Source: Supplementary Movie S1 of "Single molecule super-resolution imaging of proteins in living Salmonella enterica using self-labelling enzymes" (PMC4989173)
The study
The authors fuse bacterial proteins to the self-labelling enzymes HaloTag or SNAP-tag, label them with cell-permeable dyes, and localise and track single molecules in living Salmonella.

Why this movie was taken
It belongs to a set of tracking movies of different proteins. Here the protein is SiiF, the inner-membrane-associated ATPase subunit of the SPI4 type I secretion system, fused to HaloTag and labelled with the red dye tetramethylrhodamine (TMR). Live bacteria on agarose were imaged by TIRF microscopy with 561 nm excitation. Grey pixels are TMR fluorescence; coloured lines are computed trajectories, one colour per trajectory. The cell outline is not marked. Single panel. Recording was 500 frames, 31 ms exposure, 67 ms cycle (about 15 frames per second); the file holds fewer frames. The printed clock runs from 00:00 to 00:15, probably seconds, which may not match the stated cycle time. The matching figure gives a 0.5 µm scale bar; the movie's bar length is not stated.

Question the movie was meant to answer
How do individual labelled SiiF molecules behave over time in a living bacterium, and how far do they move?

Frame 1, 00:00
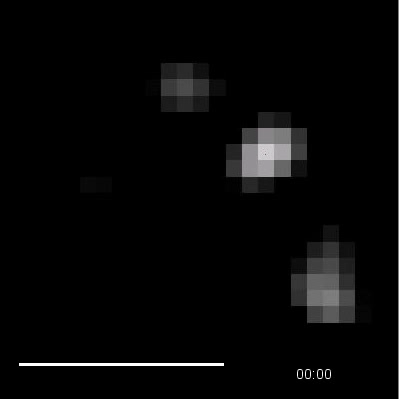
SiiF is the motor of a type I secretion machine that, as known from other work, spans the *Salmonella* envelope: SiiF in the inner membrane, SiiD across the periplasm and SiiC in the outer membrane. ATP hydrolysis by SiiF powers export of SiiE, a giant adhesin that helps the bacterium attach to polarised epithelial cells. HaloTag binds its TMR ligand covalently, so each dye follows one SiiF subunit until it bleaches or leaves the illuminated layer near the coverslip. The experiment probes whether SiiF wanders through the fluid membrane or is held in place, as might be expected if it is built into an envelope-spanning complex.

At this moment labelled SiiF sits at three clearly separate sites, with a barely detectable fourth, rather than as an even glow. The middle site is much the strongest, perhaps because it holds several labelled subunits (ABC transporters of this family work as dimers) or lies closer to the coverslip. The lowest signal is elongated, which could mean two unresolved molecules or one moving during the exposure. Diffraction sets the minimum spot size, so spot width does not measure the complex. No trajectory is drawn yet, so mobility is still unknown, as is each site's position within the unmarked cell.

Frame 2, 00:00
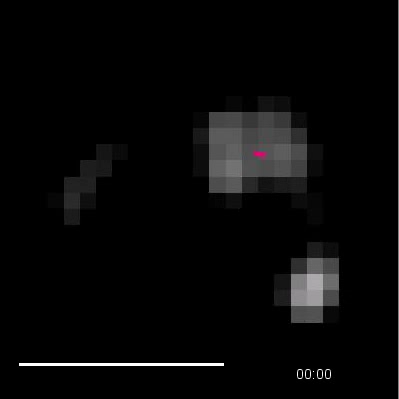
SiiF already looks partly mobile from one displayed frame to the next, not uniformly locked in place. The upper site has emptied, while the strong middle site has become a broad patch with two lobes about three camera pixels apart. Its peak is lower, yet its total light is up by about 40%, somewhat more than the upper site lost. That favours the upper molecule having diffused through the inner membrane to sit beside the middle one over bleaching alone, although one dye switching on at the middle as another switched off would look the same.

The first trajectory, at the middle site, covers less than a pixel, which would suggest confinement. However, its end lies between the two lobes, so the tracker may have averaged two molecules and understated their movement.

The lower SiiF signal stays close to its starting place and becomes more compact at almost unchanged total light, which fits one molecule that moved during the first exposure and then slowed, rather than the arrival of a second. It is the best candidate for anchored SiiF. The faint site opposite is now a streak, possibly a fast-moving molecule, but too weak to judge.

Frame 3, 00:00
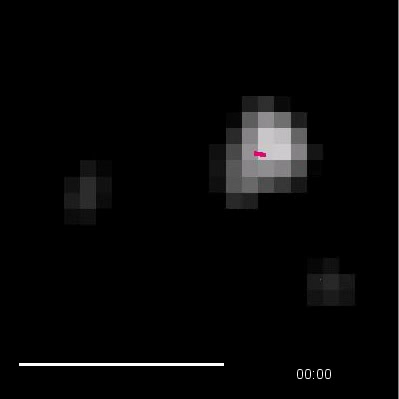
SiiF at the middle site draws back into one strong focus, so the spread seen a moment ago was not a lasting separation. A dimmer shoulder remains, roughly between the directions of the opposite and lower sites, which fits at least two labelled subunits shifting within about a diffraction width of each other. The total light there rises again, so nothing points to bleaching; the flattened peak came from light spread by movement or by emitters sitting apart, with blinking or a change in depth adding to the swings. The trajectory has not lengthened, although the peak now lies beside it, so it gives no new measure of mobility.

The lower SiiF signal has almost vanished, leaving a faint remnant slightly displaced. Its dye probably bleached or blinked, or the molecule moved around the curved membrane out of the evanescent field. That weakens my earlier choice of it as the best anchored candidate. The faint opposite site persists near its former place and is more compact, which weakens the fast-mover reading.

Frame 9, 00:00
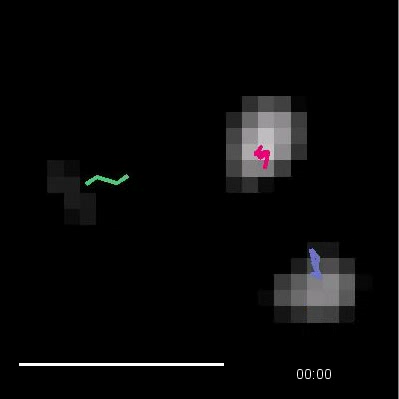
SiiF now shows restricted local movement at two sites and possibly longer excursions elsewhere. The middle trajectory remains a small knot, although its signal flared, spread and refocused. Those swings fit several labelled subunits jostling together, blinking or changing depth. A dim signal returns close to the vacated upper site and one frame later is a streak leading from there to the middle patch. A SiiF that left and came back, or a dye that recovered, would fit, so permanent bleaching of every dye at the upper site is less likely; a different molecule passing is also possible.

The lower SiiF signal has returned, so bleaching no longer explains its earlier loss unless a second molecule arrived; blinking or a brief exit from the evanescent field is likelier. Its trajectory doubles back along a short stretch instead of wandering off, consistent with loose tethering, perhaps to partner proteins. A few steps of free diffusion could by chance look similar.

The faint opposite site has gained a track running toward the middle site and covering more ground, which revives the mobile reading. Yet the remaining signal lies beyond the track's starting end, and such dim molecules localise poorly, so linking error or two molecules could also explain it.

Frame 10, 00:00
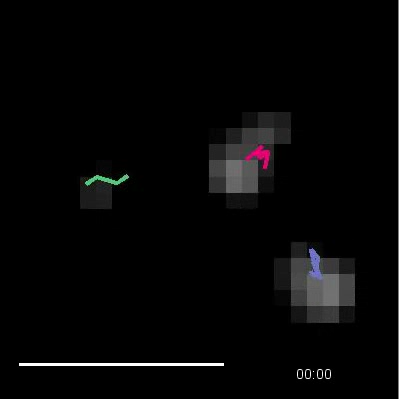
SiiF at the middle site makes its clearest shift so far. The bright patch loses over half its light and its peak moves a few camera pixels to the side facing the opposite site, leaving a dim tail where the peak had been. The trajectory gains a step in the same direction, almost a camera pixel beyond its knot, so my reading of confinement there needs loosening. A labelled subunit may have slid along the inner membrane while a neighbour stayed behind. Alternatively, a bright subunit blinked, bleached or left the evanescent field, unmasking another already there. The new track end lies between peak and tail, which again suggests that two emitters were averaged.

The lower SiiF holds its place, with only a small shift in its peak and no clear track growth, modestly supporting local restraint. The faint opposite signal now lies beside the beginning of its track, closer than before, but that track has not grown, so its longer excursion remains unconfirmed.

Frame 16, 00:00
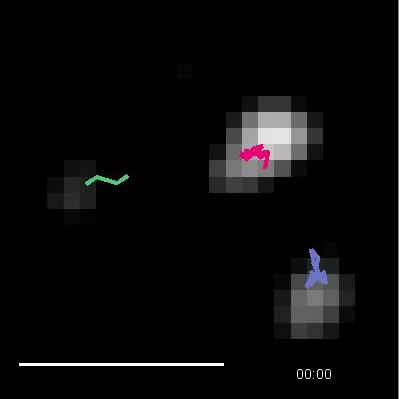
SiiF at the middle site keeps fluctuating around one locality. Its signal rounds up, almost disappears, returns dim and spread, then flares to its brightest of this interval, with the peak at the opposite end of the patch from before and a dimmer tail behind. The shift I called the clearest was therefore short-lived, and its trajectory now doubles back within the same small area. Two or more restrained subunits with fluctuating dyes or depth would fit, as would a bright newcomer joining them. The present peak lies off the track, so the path probably still blends emitters.

The lower SiiF remains visible despite flickering, and its track adds short sideways steps without wandering away, strengthening the case for tethering.

The vacated upper site lights up again, dimly, several times within one to two camera pixels of its first position. Once this happens while the middle site is almost dark, and once the dim signal stretches toward the middle patch. A SiiF moving back and forth between the two places would fit, as would separate dyes blinking in turn; it is untracked, so these cannot be told apart. The faint opposite signal comes and goes near its track's start; the track has not grown, so its excursion gains no support.

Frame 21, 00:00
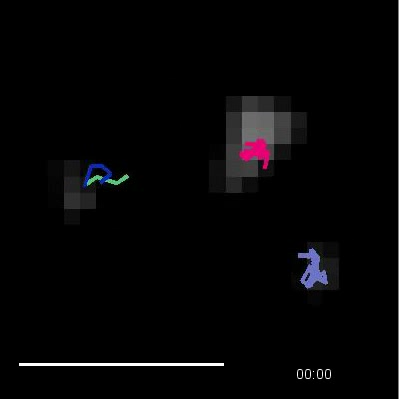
SiiF at the opposite site now looks more like a molecule moving back and forth within a small membrane patch than one on a long excursion. A new trajectory starts near the old one's beginning, loops over the same ground and turns back. The signal briefly brightens over both tracks, then reappears dimly beyond their starting end. The same subunit may have been lost and picked up again, since the tracker assigns a new identity after a gap; two blinking neighbours are also possible.

The middle SiiF gathers into an intense focus, splits into two lobes, refocuses and then fades along its length. The lobes strengthen the case for at least two labelled subunits, and the path, still a small knot, probably blends them. Earlier recoveries make bleaching a premature explanation for the fading.

The lower SiiF dims almost to nothing. Its track gains a sideways step while the signal is very weak, so that step says little about real motion, but the path remains local, compatible with tethering.

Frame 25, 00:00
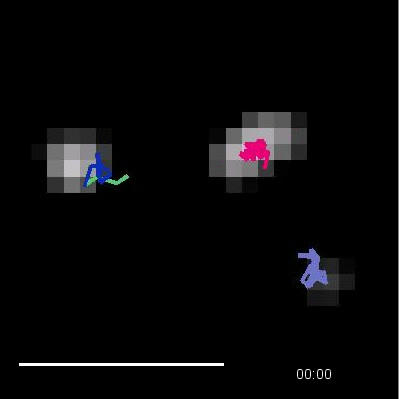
SiiF at the opposite site is now far easier to detect: after several dim appearances that shifted between the track and its surroundings, it flares to rival the middle site. A labelled subunit may have moved deeper into the evanescent field or resumed bright emission, or a second one may have joined it. The bright peak lies just beyond the tracks' starting end, and the newer track, which gained a short spur while the signal was faint, has not reached it. SiiF therefore still seems to revisit one small area, though a change of molecule remains possible.

The middle SiiF recovers strongly, fades into two weak lobes, then brightens again as an elongated patch. That argues against the earlier fading being permanent bleaching of all its dyes and again favours several nearby emitters. Its path only fills in the same knot.

The lower SiiF disappears, then returns faintly at the outer side of its track. The track does not grow, so tethering gains no new support.

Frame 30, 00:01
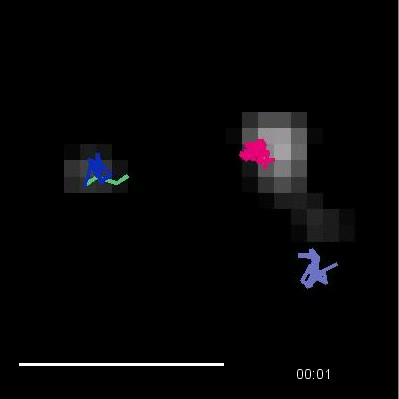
SiiF at the lower site now gives the clearest sign of mobility so far. Its dim signal shifts from the outer side of its track toward the middle site over successive frames, disappears once, then reappears about three camera pixels from where it began, with a faint bridge to the middle patch. One labelled subunit diffusing along the inner membrane would explain this progression, so my case for tethering there weakens. A different molecule appearing after the gap is possible, as is the untracked one seen earlier near the middle site. The track gains only an outward spur and then stops, so it misses most of this apparent displacement.

The middle SiiF refocuses from two lobes, dims broadly, then recovers with its peak on the far side of its knot from the opposite site. A short track step follows that way, still local.

The opposite SiiF loses its flare within one frame and nearly vanishes before returning dimly over its tracks. That flare was brief, favouring blinking or depth change over a lasting arrival, and the newer track still covers the same patch.

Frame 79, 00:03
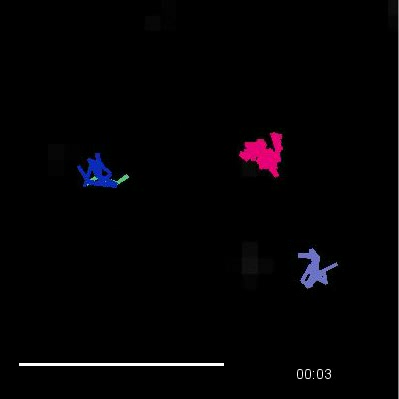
Labelled SiiF goes dark across the patch one site after another, probably as TMR dyes bleach, though earlier recoveries mean blinking or loss from the evanescent field remains possible. The middle site lasts longest. Its light keeps swinging while its average falls by about 40%, then the whole site vanishes between one frame and the next. Such an abrupt loss suits one last dye bleaching or switching off better than the gradual fading of many dyes together. Before that, the light leans toward the lower site around 00:01, then settles about 1.5 camera pixels farther from it around 00:02. The track follows part of this, adding an outward step and then a spur toward the late position. It now spans about 2.7 camera pixels, so "small knot" understates the range, but several emitters taking turns would also widen it.

The opposite SiiF goes dark early. Before that, its newer track retraced much of the older one, supporting back-and-forth movement in one area, whether by one subunit or two. A dim signal shows once more at the vacated upper site, then not again.

The displaced lower signal has gone and its track is unchanged, so its proposed diffusion gains no support. A very faint spot now beside that track cannot be assigned.

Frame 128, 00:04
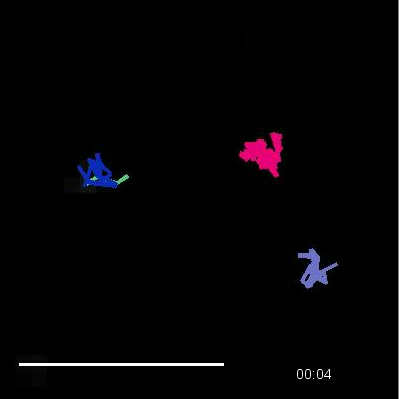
The labelled SiiF at all three tracked sites stays dark or nearly so, and no trajectory grows. This dark spell outlasts the earlier flickers from which signals recovered, so permanent TMR bleaching is now the likelier explanation, although long-lived dark states or loss from the evanescent field remain possible. Losing the dye does not mean losing the protein: SiiF subunits probably still sit in the inner membrane, unseen.

Very dim specks appear briefly at scattered places, including between the sites and far from any track, without a progression that would mark one diffusing molecule. They look more like background than SiiF, which also makes the faint spot I noted beside the lower track probably noise. A weak signal returns at the outer end of the opposite site's tracks, where SiiF was seen before, but it is no stronger than those specks. The paths are now only a record of earlier motion, so this interval neither supports nor weakens tethering.

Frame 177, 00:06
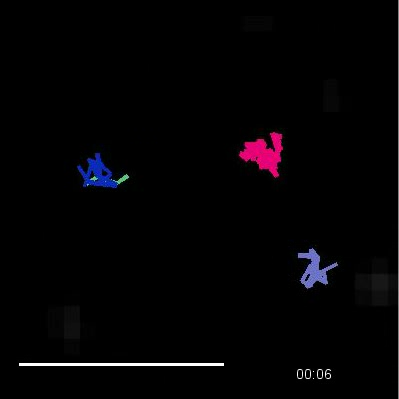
Labelled SiiF remains dark at all three tracked sites for roughly another two seconds of clock time, and no trajectory grows. The longer this lasts, the better permanent TMR bleaching explains it, although long-lived dark states are not excluded. The proteins themselves probably remain in the inner membrane.

A few fluorescent molecules still seem to pass. At the start of 00:06 an elongated patch lights up between the opposite and middle sites for a single frame, with about three times the light of any other signal in this interval. A still-fluorescent SiiF crossing the evanescent field and moving during the exposure would fit, though one frame gives no path. A dim, elongated signal also appears twice around 00:05 on the outer side of the middle track and soon disappears. A faint patch touches the inner end of the opposite site's tracks once, too briefly to show that its subunit recovered. The latest specks lie beyond the lower site and well away from the opposite site, where no SiiF was tracked. Background noise, stray unbound dye or fast, out-of-focus SiiF could all produce such scattered flashes, so they say nothing firm about mobility or tethering.

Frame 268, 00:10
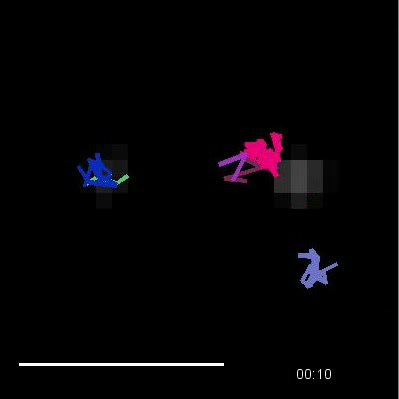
Fluorescent SiiF returns beside the middle site after the long dark spell and stays for about two seconds of clock time. From late 00:07 until near the end of 00:09 a dim, flickering signal is present there in most frames, about two camera pixels from the old knot on the side facing the opposite site, usually shifting by little more than one camera pixel between frames. Two new trajectories catch only parts of this, with steps of up to about two camera pixels. A locally restrained subunit whose dye blinks would fit; TMR is known to switch repeatedly between bright and dark states (PMC11301680). Permanent bleaching therefore cannot explain the whole dark spell: dyes recovered, or unbleached SiiF arrived.

Near the end of 00:09 the behaviour changes. The signal leaves this place, and into 00:10 a spot of similar or greater brightness turns up in nearly every frame somewhere else: between the sites, by the lower track, near the vacated upper site and back at the middle knot. Shifts reach about ten camera pixels, too long for the tracker to join. One molecule set free to roam the cell would explain a single main spot per frame, but several molecules lighting up in turn would too, and a cleaved HaloTag or unbound dye could move this fast. In *E. coli* the inner-membrane protein TonB stays within about 0.27 µm of a centre (PMC5147803), so cell-wide roaming would be unusual for anchored SiiF.

By the last frame a brighter signal lies on the knot's far side and a dim one over the opposite site's old tracks.

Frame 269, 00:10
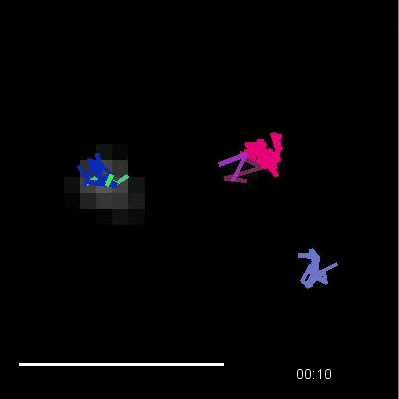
SiiF at the opposite site is clearly fluorescent again, close to where it was tracked in the first seconds. The dim signal already there strengthens about sixfold into a broad patch, and a new trajectory makes a short step, under a camera pixel, across the old paths. A subunit that stayed put while its TMR was in a long dark state would suggest lasting local restraint; a fresh SiiF entering the same patch would instead suggest a preferred membrane site or chance. One short step cannot decide, and the brightest signal lies about a pixel beyond the track, so movement or a second emitter may be blurring the position.

The brighter signal beside the middle knot disappears in the same frame without a track, through blinking, bleaching or departure from the evanescent field. Since bright spots have just been turning up at widely separated places, one fast molecule landing here cannot be dismissed, although the dim signal already present points to a separate dye. The lower site stays dark.

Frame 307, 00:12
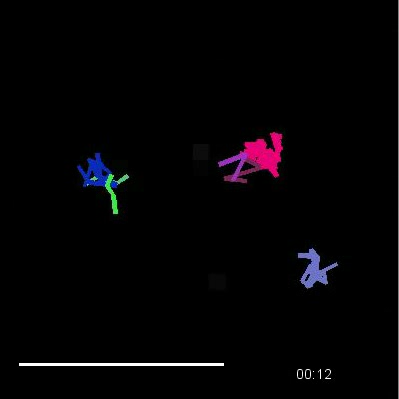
SiiF at the opposite site moves out of the small area where it had been tracked, then goes dark. Within 00:10, the new trajectory grows from one short step to a path of a little over two camera pixels, bending once and then running away from the old paths. In the same frame the signal stretches into a streak reaching beyond the end of the track, as expected of a molecule moving during the exposure. My suggestion of a subunit that stayed put through a long dark state is therefore weaker: this one is at most loosely restrained. Its few aligned steps do not require directed transport, since free diffusion can look straight briefly, and a second emitter taking over could also shift the position.

The loss of signal right after this run fits TMR bleaching, or SiiF following the curved membrane out of the evanescent field. It also ends the nearly continuous run of signals that began late in 00:07: until 00:12 all sites stay dark and no track grows, and scattered faint specks show no traceable motion. So sudden an end suggests that very few fluorescent molecules, perhaps one or two, produced that run.

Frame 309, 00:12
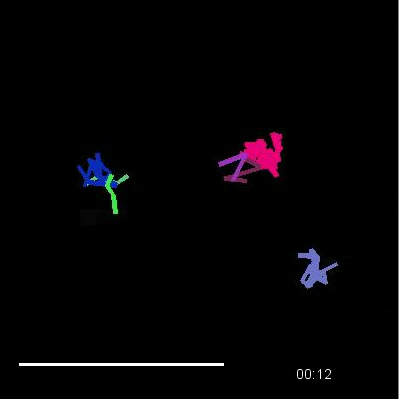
SiiF shows no measurable movement in this very short interval: no trajectory grows and the lower site stays dark. A labelled subunit may have been glimpsed beside the middle site, on the side facing the opposite site. There a dim signal several camera pixels across appears at the outer end of the tracks drawn at 00:08 and 00:09 and is gone one frame later. It is broader than the one-pixel specks I have treated as background, as expected for light from a real emitter spread by diffraction, and it falls where SiiF was followed earlier.

A TMR dye flickering on, or a mobile subunit crossing the evanescent field, would each fit. One untracked appearance cannot tell whether SiiF lingers at this spot or is passing through. The speck now beside the end of the opposite site's latest track is too faint to count as that molecule's return.

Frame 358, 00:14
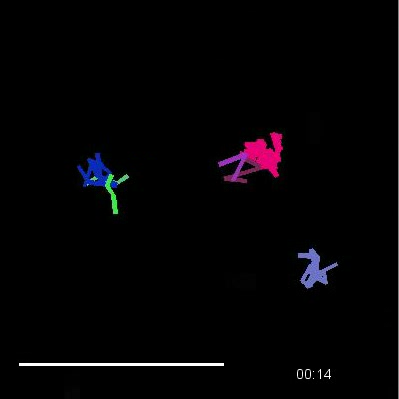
Labelled SiiF remains almost entirely dark between 00:12 and 00:14: no trajectory grows, and neither the lower nor the opposite site regains a convincing signal. With most TMR probably bleached or in long dark states, too few fluorescent subunits remain in the evanescent field to follow, so this interval adds no measure of mobility.

The nearest thing to a SiiF sighting is a dim patch about two camera pixels wide at the edge of the middle knot, on the side facing the lower site, around 00:13. A flickering dye or a subunit passing through would fit, but it soon disappears without a track. A similar patch at 00:12 lies about four camera pixels beyond the knot, on the side away from the opposite site, where no SiiF was tracked. Each carries only about a third of the light of the earlier 00:12 glimpse beside the middle site, so they rank with background, and that glimpse remains the better candidate for SiiF. The remaining specks are scattered and show no traceable motion.

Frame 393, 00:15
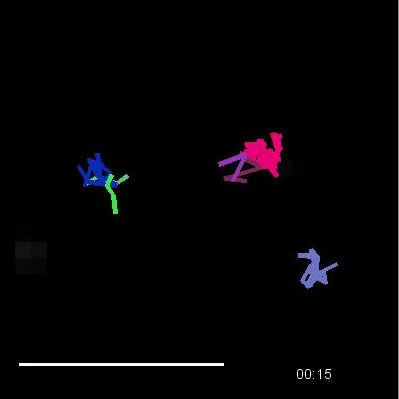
SiiF yields no new measure of movement as the recording ends: no trajectory grows, and the three tracked sites stay essentially dark. A few fluorescent subunits may still pass through the evanescent field, or their dyes may briefly recover. The best candidate, in the first half of 00:15, is a patch several camera pixels across, about five pixels from the middle knot and broadly on the side away from the lower site. It soon disappears without a track. Dimmer patches appear between the opposite and lower sites, just outside the lower track, and finally beyond the opposite site. Their order shows no continuous path, so joining them into one travelling molecule would be guesswork; background or stray dye remains possible.

Taken together, the early tracks show SiiF mostly revisiting small areas rather than sitting rigidly still. Later, one dim signal lingered beside the middle site for about two seconds, and then spots turned up all over the patch within about one second, untracked. That fits loosely restrained subunits alongside a more mobile population, but mixed emitters, dye loss and short tracks leave stable assembly into the secretion complex unproven. Without a stated scale, these distances cannot be converted reliably into diffusion rates.

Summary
SiiF is the inner-membrane ATPase that, as known from other work, powers export of the adhesin SiiE through an envelope-spanning SPI4 machine. Each covalently bound TMR reports one labelled subunit while it fluoresces near the coverslip.

At 00:00 SiiF is visible at three clear sites and one faint one. The upper signal leaves at once but recurs dimly within two camera pixels of its first position until 00:01. The middle site fluctuates, repeatedly splits and refocuses, and builds a dense, local track. The lower track stays short and doubles back, although its signal later shifts away untracked around 00:01. Tracks at the opposite site retrace the same ground.

The middle site is the last to go, vanishing in one frame at the end of 00:02, probably by bleaching. From late 00:07 a dim, blinking signal lingers beside it for about two seconds, with two short tracks. Near the end of 00:09 spots begin to turn up in nearly every frame at widely separated places. At 00:10 SiiF reappears at the opposite site and runs beyond its old tracks before vanishing. Afterwards only rare, untracked signals appear, and no path grows through 00:15.

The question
The movie answers this partly. In the 00:03 frame, the many-step paths at the middle and opposite sites cover only about one-fifth of the scale bar (roughly 2.5 camera pixels), which suggests restrained motion. The 00:10 opposite-site track covers a similar distance in only a few steps, and the untracked spots at 00:09–00:10 lie up to about ten camera pixels apart from one frame to the next. These suggest freer motion, if they come from one molecule. The drawn tracks leave that episode out, so they understate the mobile part.

Distances remain uncertain. Compact spots are about a fifth of the bar wide; if the bar were the figure's 0.5 µm they would be near 0.1 µm, narrower than diffraction allows. The bar is therefore probably about 1 µm or more, and the confined ranges about 0.2 µm or more. In *E. coli*, TonB is confined to about 0.27 µm radius in the inner membrane (PMC5147803), so confinement alone does not prove assembly. The clock is also uncertain, since 15 seconds matches 500 exposures of 31 ms, whereas 67 ms cycles would take about 33 seconds; about a fifth of the recorded frames are missing from the file. Dim light seems to be hidden while a bright spot is present. Mixed emitters, localisation error and unmarked cell edges prevent firm diffusion rates or proof of anchoring.

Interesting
1. SiiF at the middle site repeatedly splits into two lobes and recovers its brightness, so two or more labelled subunits may share one place, perhaps as a dimer or cluster; two-hybrid assays show SiiF binding itself (PMC12607715). The last light disappears in a single frame, as one dye would. Confidence is moderate for several emitters and low for a dimer. Counting bleaching steps, and two-colour labelling at low density, could test this.

2. Signals return near the middle and opposite sites after long dark spells. Either TMR, known to switch between bright and dark states (PMC11301680), recovers, or unbleached SiiF enters preferred membrane sites. Confidence is high that signal returns, but low about the cause. Fixed cells would show dye recovery without protein exchange; co-imaging SiiC or SiiD would show whether these sites hold secretion machines.

3. A signal that lingers beside the middle site and is followed by spots all over the patch may be one SiiF released from restraint. Confidence is low: several molecules in turn, a cleaved tag or free dye could give the same. Faster imaging, a free-HaloTag control, and tracks from wild-type cells, *siiC* or *siiD* deletions and an ATPase-dead SiiF could separate these.

